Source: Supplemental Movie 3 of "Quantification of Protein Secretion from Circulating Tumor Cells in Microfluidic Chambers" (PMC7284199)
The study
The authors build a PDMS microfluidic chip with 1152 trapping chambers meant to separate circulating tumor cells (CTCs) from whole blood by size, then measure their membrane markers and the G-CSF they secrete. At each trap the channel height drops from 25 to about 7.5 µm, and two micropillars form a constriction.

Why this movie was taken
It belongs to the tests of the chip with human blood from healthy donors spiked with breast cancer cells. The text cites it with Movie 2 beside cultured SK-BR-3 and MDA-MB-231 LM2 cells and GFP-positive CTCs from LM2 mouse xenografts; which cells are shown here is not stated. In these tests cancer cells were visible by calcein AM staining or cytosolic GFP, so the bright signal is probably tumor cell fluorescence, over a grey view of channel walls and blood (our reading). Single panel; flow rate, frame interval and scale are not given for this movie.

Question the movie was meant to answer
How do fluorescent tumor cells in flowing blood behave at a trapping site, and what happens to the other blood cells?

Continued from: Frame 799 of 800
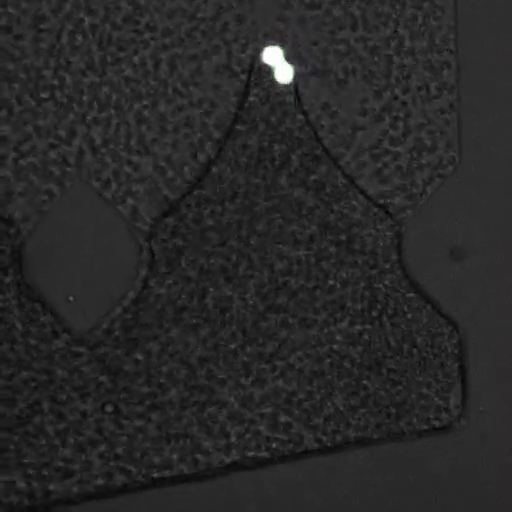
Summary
The trap sorts cells by size and stiffness: blood converges into a tapering deep pocket, then spills over a step into a channel about 7.5 µm high, which deformable red cells should pass more easily than large tumor cells. Times are frame numbers, as no interval is given.

From frames 1 to 257, blood carried a fluorescent two-lobed body, probably two adhering tumor cells, toward the narrow end, rocking and turning; it sped up near frame 257 as the pocket narrowed. By frame 313 it slowed at the pillar-side edge, where the stream itself also dwindles. By frame 413 one cell had caught there and its partner swung around it by roughly 120°. By frame 513 the pair had slipped free and wedged in the tip, where it stayed to frame 799, two-lobed and bright, without visible extension over the step.

Red cells kept moving to the end. They quicken toward the neck, are slow in the tip, and move obliquely outward just beyond both side edges, so most blood seems to leave over the sides. Per frame, they moved roughly 1.5 to 3 times as far late as early, depending on place. A round unlabelled body, probably a white cell, entered before frame 713 and stopped near frame 771, far from the step, while red cells streamed past it.

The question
Partly answered. For the tumor cells the answer is clear: blood carries them passively into the pocket (frames 1-313), they catch briefly and pivot (313-413), and they then lodge in the tip without passing or separating (513-799). This is one doublet, so it says nothing about capture efficiency or single cells, and the step's role is inferred from the chip design. Nor is such a hold permanent: in Supplemental Movie 2 a fluorescent cell straddling the end of a similar pocket creeps about 10 µm in 40 min, and by 42 min lies well downstream.

For other blood cells the evidence is collective. Red cells stream toward the step inside the pocket and outward just beyond it, without piling up behind the doublet, which strongly supports passage, but no single crossing is resolved. White cell passage was not tested: one large unlabelled body slowed in the tip and faded near frames 103-111 with unknown fate, and the later one never reached the step. A few blood cells stick: averaging frames shows one small body beside the step, opposite the pillar side, from about frame 240 that shifts only slightly by the end.

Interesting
1. The pair stayed joined through the pivot (frames 313-413) and wedging. This could mean strong adhesion, perhaps through cadherins, or an unfinished division. That it stayed joined is fairly certain; the cause is unknown. Other work saw breast cancer clusters come apart in capillary-sized forks, more so when actin was disrupted (PMC13197843). Nuclear and midbody staining would separate the two, and calcium chelation or cadherin blocking would test adhesion.

2. The wedged pair showed no visible creep into the shallow channel from frames 613 to 799, although the red-cell flow around it was faster than early on. Nucleus and cortex may resist the available pressure, or the interval may be too short, as the slow creep in Movie 2 suggests. Confidence is high for the observation and low for the mechanism. Raising pressure stepwise, with lamin A/C depletion or actin disruption, would test it.

3. The round body stalled far from the step (771-799) after an earlier brief halt (729-737), while nearby red cells kept their speed. This makes local sticking to a wall likely and a loss of flow unlikely; whether it is a white cell is uncertain, and a bubble is not excluded. CD45 staining and a surface coating that blocks adhesion would test this.

